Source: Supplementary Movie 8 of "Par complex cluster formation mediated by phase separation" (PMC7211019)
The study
The authors ask how the Par complex (Par3, Par6 and the kinase aPKC) becomes concentrated at one side of a cell. They combine fly neural stem cells, cultured COS7 cells and purified proteins in a test-tube system.

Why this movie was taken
It belongs to the purified-protein experiments; there are no cells in it. Par3N (the N-terminal part of rat Par3: the NTD and PDZ1-3 domains) and mouse Par6β, both made in bacteria, are mixed and form droplets, viewed in a thin chamber between slide and coverslip. The preformed droplets are treated with 1,6-hexanediol, a small alcohol used to probe hydrophobic interactions. The view is a single greyscale panel, apparently DIC (transmitted light), so no colour marks either protein. The printed clock runs from 00:00:00 to 00:01:02, probably hours:minutes:seconds, so about 62 s. The hexanediol dose, the exact moment of its addition and the scale are not given in the material available.

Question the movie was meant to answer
How, if at all, do preformed Par3N/Par6β droplets respond to 1,6-hexanediol over time?

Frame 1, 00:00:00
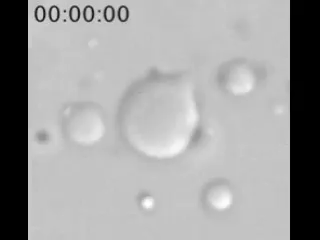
Par3N and Par6β have condensed out of solution into protein-dense droplets surrounded by a dilute phase. With no label, the contrast comes from refractive index: each droplet's shaded relief marks an interior that bends light differently from the buffer, as concentrated protein would, but it cannot separate Par3N from Par6β. From other work, the Par3 NTD self-associates head to tail into oligomers [PMC9290619] and its PDZ domains bind the C-terminal motif of Par6; reviews name PDZ3 [PMC8508713] or PDZ1 [PMC9290619] as the docking site. Oligomerised Par3 therefore offers many linked Par6 sites, and such multivalency probably holds the condensed network together. In cells, similar assembly could concentrate the Par complex at one cortical side.

Hexanediol weakens hydrophobic contacts. If these are essential and the proteins exchange readily, the droplets should dissolve; a gel-like or solid aggregate would often resist.

At the clock's start the condensates are intact, with distinct boundaries. The smaller ones are nearly round, as surface tension would make a liquid. The largest is rounded along much of its edge but has an angular corner and small bodies against it, perhaps from incomplete fusion, pinning to the glass or early hexanediol action. Since the time of addition is unknown, this may not be an untreated baseline, and one frame cannot establish fluidity.

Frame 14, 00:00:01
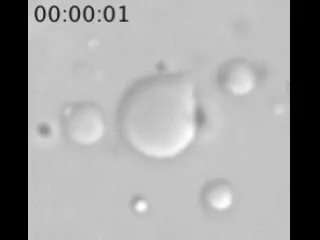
The Par3N/Par6β condensates remain phase-separated over this second. The large droplet and its three mid-sized neighbours keep their size, position and clear boundaries, so any loss of protein to the dilute phase is still too small to see. That fits hexanediol not yet having reached them or not yet having acted, but it also fits resistance, and one second cannot decide.

Only the small bodies travel. The smallest bright droplet drifts away from its mid-sized neighbour, while the body beside the large droplet slides along its flank. Their differing directions suggest thermal motion, perhaps with local flow, while the larger droplets have probably settled on the glass.

The flank bulge flattens as that body passes, so it was probably mostly optical overlap. The body above the large droplet shifts and now looks separate, which weakens my earlier suggestion of incomplete fusion; both bodies may lie at other depths. The angular corner persists, leaving pinning plausible.

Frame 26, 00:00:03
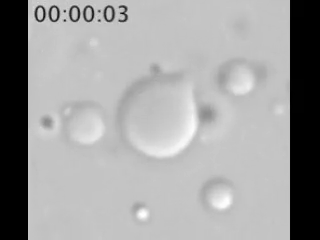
The Par3N/Par6β condensates still show no net loss of protein to the dilute phase: the large droplet and its mid-sized neighbours keep their diameters, boundaries and relief. Dissolution has not visibly begun by 3 s, though hexanediol may not yet have reached them, so this is not yet evidence of resistance.

Small bodies keep moving through the surrounding solution. The smallest bright droplet drifts quickly at first, then mostly jitters in place, while the dark body at the far left moves in a different direction. This supports thermal motion, perhaps with weak local flow, over one shared current.

The body beside the large droplet pulls clear without merging, and the flank it covered now reads as a smooth convex curve. That strengthens the overlap explanation and suggests the two never fused, probably because they lie at different depths. The corner persists, leaving the large droplet teardrop-shaped, although surface tension alone would round a free liquid drop. In another movie of this study, labelled Par3N/Par6β droplets merge into pear shapes that have still not rounded after about nine minutes. An earlier, slowly relaxing fusion in a viscous or gel-like condensate is therefore at least as likely as local pinning to the glass.

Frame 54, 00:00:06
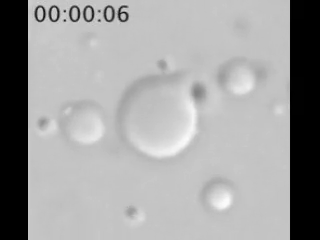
The Par3N/Par6β condensates still hold their protein at 6 s: the large droplet and its three mid-sized neighbours keep their size and relief, so hexanediol has had no visible dissolving effect yet, if it has reached them.

The smallest droplet loses its bright centre within about a second and becomes a paired dark-and-light relief. This could be mistaken for protein loss, but the sudden switch more likely means it drifted to another depth. The far-left body takes on a similar relief, so the dark bodies are probably small droplets at other depths too.

The body beside the large droplet moves away, returns, then travels along the flank to the corner, while the one above wanders to the edge and off again. These reversals strengthen the case for thermal motion. Neither merges, through depth separation or slow coalescence. The dent beside the corner tracks the passing body, so it is probably overlap rather than erosion; the corner itself remains unrelaxed.

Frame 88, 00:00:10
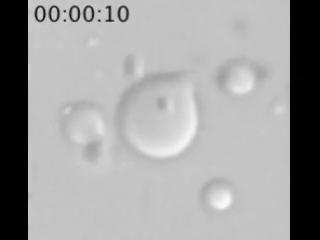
Liquid now sweeps through the chamber, probably as hexanediol is delivered, although the frames cannot show the alcohol itself. Just after 7 s the free small droplets all leave within about an eighth of a second, and other bodies then cross in one shared direction, from the side of the lower-right droplet toward the upper-right one. Some move at several large-droplet diameters per second and appear as streaks, as fast drift during exposure would produce. Sudden dissolution of the smallest condensates is less likely, because similar bodies keep arriving and the tiny stationary spots survive. By 10 s some passing bodies look less smeared, so the flow may be slowing.

The large Par3N/Par6β droplet and its three neighbours neither shift nor shrink, which strengthens the idea that they adhere to the glass. The corner is unchanged, as either pinning or slow relaxation would leave it. The dent beside it disappears with the passing body, confirming overlap, and the body now seen across the large droplet is passing at another depth. If this is the addition, the first 7 s were essentially the untreated baseline, contrary to my worry about early hexanediol action.

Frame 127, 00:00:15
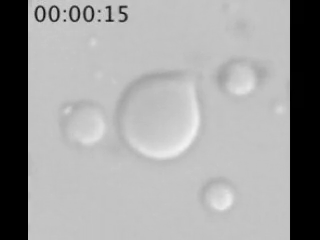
The adhering Par3N/Par6β condensates stay phase-separated while solution keeps moving past them, but the first sign of a response appears at about 14–15 s. Small bodies cross over or beside the large droplet in under a second, all in the direction the flow took earlier, without leaving a scar or bulge, and the notch in the left-hand neighbour disappears with the body that covered it. These bodies are therefore passing at other depths, neither fusing nor eroding the droplets. By 15 s some look compact rather than streaked and travel more slowly, which supports slowing flow.

The response is small: after holding nearly steady for some six seconds of flow, the relief of all four droplets begins to fall. The lower-right droplet, the smallest of the four, starts about a second ahead of the others and fades most. The large droplet's outline also widens by about 2–4 per cent. Incoming hexanediol could raise the buffer's refractive index, which would lower contrast, or solvent could enter and loosen the protein network, which would also explain the widening. This is an onset rather than dissolution, since every boundary is intact and the corner remains.

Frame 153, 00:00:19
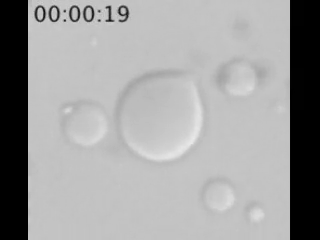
The Par3N/Par6β condensates are now loosening while remaining phase-separated, probably as hexanediol enters them and weakens some of the contacts between proteins. Between 15 and 19 s all four adhering droplets widen by roughly 4–7 per cent, and their relief fades together: the large one loses about a fifth of its remaining contrast and the lower-right one more than a third. These changes build steadily, as a continuing response would.

Solvent entry would dilute the protein and explain both changes; lower surface tension could also let droplets spread on the glass. Higher buffer refractive index would reduce contrast but not readily explain widening. Focus drift is a poor explanation, because the fleck beside the left-hand droplet and the dark spots flanking the upper-right one keep their contrast. Several tiny stationary spots do fade over the same seconds, so these are probably small adhering condensates responding too.

A small compact body arrives near the lower-right droplet without merging. No boundary has broken and the corner persists, so this is probably softening before dissolution, if dissolution follows.

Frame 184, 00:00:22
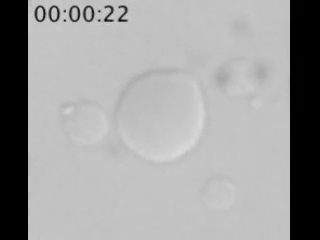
The Par3N/Par6β condensates are now dissolving, probably because hexanediol is breaking hydrophobic contacts that hold the protein network together. Between 19 and 22 s the lower-right and left-hand droplets fade to faint, slightly ragged discs and the upper-right one loses most of its relief, yet none visibly draws in; the large one widens by a further 2 per cent, then stops at about 21 s while its relief keeps falling. They therefore seem to lose protein, or take up solvent, throughout their volume rather than erode from the surface. The small drifting droplet fades as it travels with the slowed flow, and the tiny adhering spots nearly disappear. The large droplet keeps the most relief, so smaller condensates appear to lose protein faster, as their shorter escape paths would allow. The lower-right droplet also lies nearest the incoming flow, but the upper-right one lies farther downstream than the large droplet and still fades sooner.

The fleck beside the left-hand droplet stays sharp, which argues against focus drift; index matching alone should not fade small droplets proportionally more. The stationary dark spots flanking the upper-right droplet persist, so these at least may be debris rather than droplets, as I had suggested for dark bodies generally.

The large droplet's corner stays recognisable, so whatever holds that shape has not yet yielded.

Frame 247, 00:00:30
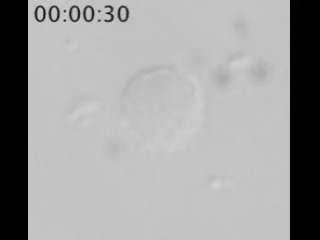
The hexanediol is now probably breaking the Par3N/Par6β network apart, as protein returns to the dilute phase from the large condensate too. Its outline fades, then loses definition on the lower left around 25 s; the lower half turns patchy and its far edge recedes by 30 s, so boundary loss now joins the bulk thinning. The smaller droplets finish sooner: by about 26 s the lower-right and upper-right ones have collapsed from faint discs to compact scraps, which look more distinct than the discs did, and the left-hand one is ragged. This supports faster loss from small volumes, and suggests that what remains gathers together.

All the scraps lie toward the downstream side of their former droplets, and the large droplet's best-preserved rim faces that way. The upstream faces may have met more hexanediol, or flow may be pushing softened material; the fleck, freed around 26–28 s, drifts downstream too. The scraps may be a more resistant, gel-like fraction. The large droplet's corner can still be made out at about 25 s, after most of the bulk contrast has gone, which fits a slow-relaxing or pinned region.

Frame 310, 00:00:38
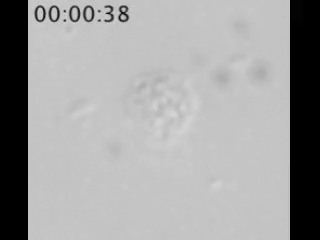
The large Par3N/Par6β condensate now loses its uniform interior and breaks into a granular remnant, probably because hexanediol has weakened the network unevenly, leaving protein-rich clumps among solvent-filled gaps. The change is quick, then slow: streaks and grains appear inside by 32 s and fill most of the droplet by 33–34 s, while the upper rim fades. The fine relief roughly doubles over these seconds although the droplet as a whole has thinned, so the remaining protein may be gathering into clumps, as the scraps of the smaller droplets seemed to do. From 34 to 38 s the grains hold their contrast and keep nearly the same arrangement, while the outline draws in.

Free liquid droplets of that size should jostle or merge, so the grains are probably held together as a gel-like residue or stuck to the glass, perhaps exposed as the overlying liquid thins. They spread across much of the former interior but are centred about a quarter of its radius downstream, on the same side as the scraps, so an effect of flow or of the direction of exposure remains possible.

The scraps of the smaller droplets persist with little further fading, suggesting that most protein leaves readily while a minor fraction resists.

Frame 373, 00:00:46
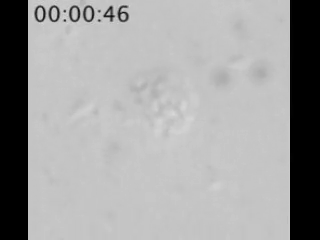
The Par3N/Par6β condensate has passed its rapid dissolution phase, leaving a residue whose edges still thin slowly. Between 38 and 46 s the large remnant loses more of its surrounding halo and curved rim, especially at the upper and left edges, while the rim on the opposite side remains. The grains themselves lose little contrast, and each stays almost where it was, strengthening the case for attachment to the glass or a cross-linked, gel-like residue over free liquid droplets. Most of the network was therefore probably sensitive to hexanediol, with a small fraction held by adsorption or by contacts the alcohol disrupts poorly; in other systems, condensates held by charge are little affected by it [PMC12084347]. The scraps of the smaller droplets also persist, the left-hand one as a thin streak.

Small dark bodies now appear, first far from the remnant at about 40 s and more widely by 45–46 s. They enter from upstream and cross in the same direction as the earlier flow, at roughly one former large-droplet diameter per second. Residual flow is therefore carrying them in rather than the remnant shedding them; whether they are undissolved protein, newly condensed droplets or debris cannot be told without a label.

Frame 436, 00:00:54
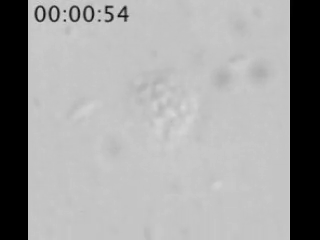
The Par3N/Par6β residue has essentially stopped dissolving: what remains of the large condensate changes little between 46 and 54 s, in contrast to the collapse at 22–34 s. Its grains keep their contrast and nearly the same arrangement, and the lower rim softens only slightly. Readily exchanging protein has probably already left, leaving a small fraction held by contacts hexanediol disrupts poorly or by adsorption to the glass. A falling local hexanediol concentration could also stall dissolution, and the movie cannot exclude that.

The scraps of the smaller droplets also stay in place, with no lasting change in contrast, so neither renewed condensation nor further loss is evident.

Small dark bodies keep streaming past in the shared flow direction at about one former large-droplet diameter per second, some beside or across the remnant, but none visibly stays or enlarges it. Solution is therefore still being exchanged around the residue, which makes its persistence more telling, and the bodies are carried by the flow rather than regrowing as droplets.

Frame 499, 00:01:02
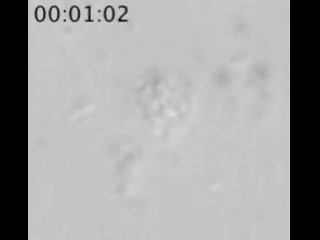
The Par3N/Par6β residue resists further dissolution to the end of the recording. The large condensate's grains keep their arrangement and contrast between 54 and 62 s, and the smaller droplets' scraps persist. The lower rim dims and the upper grains darken only in the last moment, when a passing body may overlap them, so neither is clearly a real change.

From about 58–59 s patchier, more irregular material drifts in from the upstream side, in the same direction as before but more slowly. A large, ragged body with faint droplet-like relief enters from upstream at about 60–61 s and by 62 s has travelled most of the way to the remnant. It is probably a partly dissolved condensate released elsewhere and carried in by the flow, since new condensation would be expected to make small round droplets in place.

Overall, most of the condensed material disperses within about 30 s of the flow's onset, consistent with reversible, largely hydrophobic assembly. Dilution by added liquid could contribute, however, and this movie shows no buffer-only control.

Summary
Par3N and Par6β condense together into protein-dense droplets. From other work, Par3 self-associates through its NTD and binds Par6 through its PDZ domains [PMC9290619], so many weak contacts probably link the network. From 0 to 7 s the four larger droplets stay intact and in place, probably adhering to the glass, while small bodies jitter around them. Just after 7 s liquid sweeps through in one direction, probably delivering hexanediol, yet the adhering droplets hold until about 14–15 s. From then to 19 s all four lose contrast and widen, as if solvent were loosening the network. Between 19 and 30 s they dissolve: the smaller ones are scraps by about 26 s, while the large one loses its boundary and turns granular by 33–34 s. The remnant loses its halo until about 45 s; its grains then hardly change to 62 s, although solution still flows past. Most of the protein therefore seems to return readily to solution, leaving a small resistant fraction. The late ragged body is carried in by flow.

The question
The preformed Par3N/Par6β droplets largely dissolve, mostly between 19 and 34 s, within about 30 s of the flow's onset, but they leave a residue. The movie shows this response clearly: intact droplets at 0 and 6 s, early loosening at 19 s, granular remnants at 38 s and little further loss by 62 s. It only partly answers why. Sensitivity to hexanediol fits hydrophobic contacts holding a reversible assembly together, but the addition is inferred from the flow, and no buffer-only control excludes dilution. No convincing fusion is seen here. In another movie of the study, labelled droplets do merge, but the merged shapes stay unrounded for minutes, so the material is fluid yet slow. The unlabelled view cannot tell whether both proteins leave together.

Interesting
First, a granular residue keeps its arrangement from about 34 s, and its relief grows as the smooth interior is lost. It could be a gel-like Par3N-rich network, protein adsorbed to glass or aggregate; charge-based contacts, which hexanediol leaves largely intact in other condensates [PMC12084347], are also possible. I am confident that it persists, but unsure what it is. Label each protein in a different colour, measure FRAP, and compare passivated glass and droplets of different ages.

Second, the large droplet widens by about 8–12 per cent by 22 s while fading, before its boundary breaks, and its neighbours widen too. This suggests that solvent enters and loosens the whole volume rather than eroding the surface. Focus drift is unlikely, because nearby fixed specks keep their contrast, but my confidence is only moderate, because spreading or changing optical contrast could contribute. Quantitative phase or confocal z-stacks with labelled protein, plus a buffer-only flow, would test it.

Third, smaller droplets dissolve sooner, and the residues of all four lie toward their downstream side. Shorter escape paths and directional exposure or push by the flow could explain these patterns. Confidence is moderate for size, from only four droplets, the smallest also nearest the incoming flow, and moderate for the shared direction but low for its cause. Measure many droplets under controlled microfluidic flow, then reverse it.

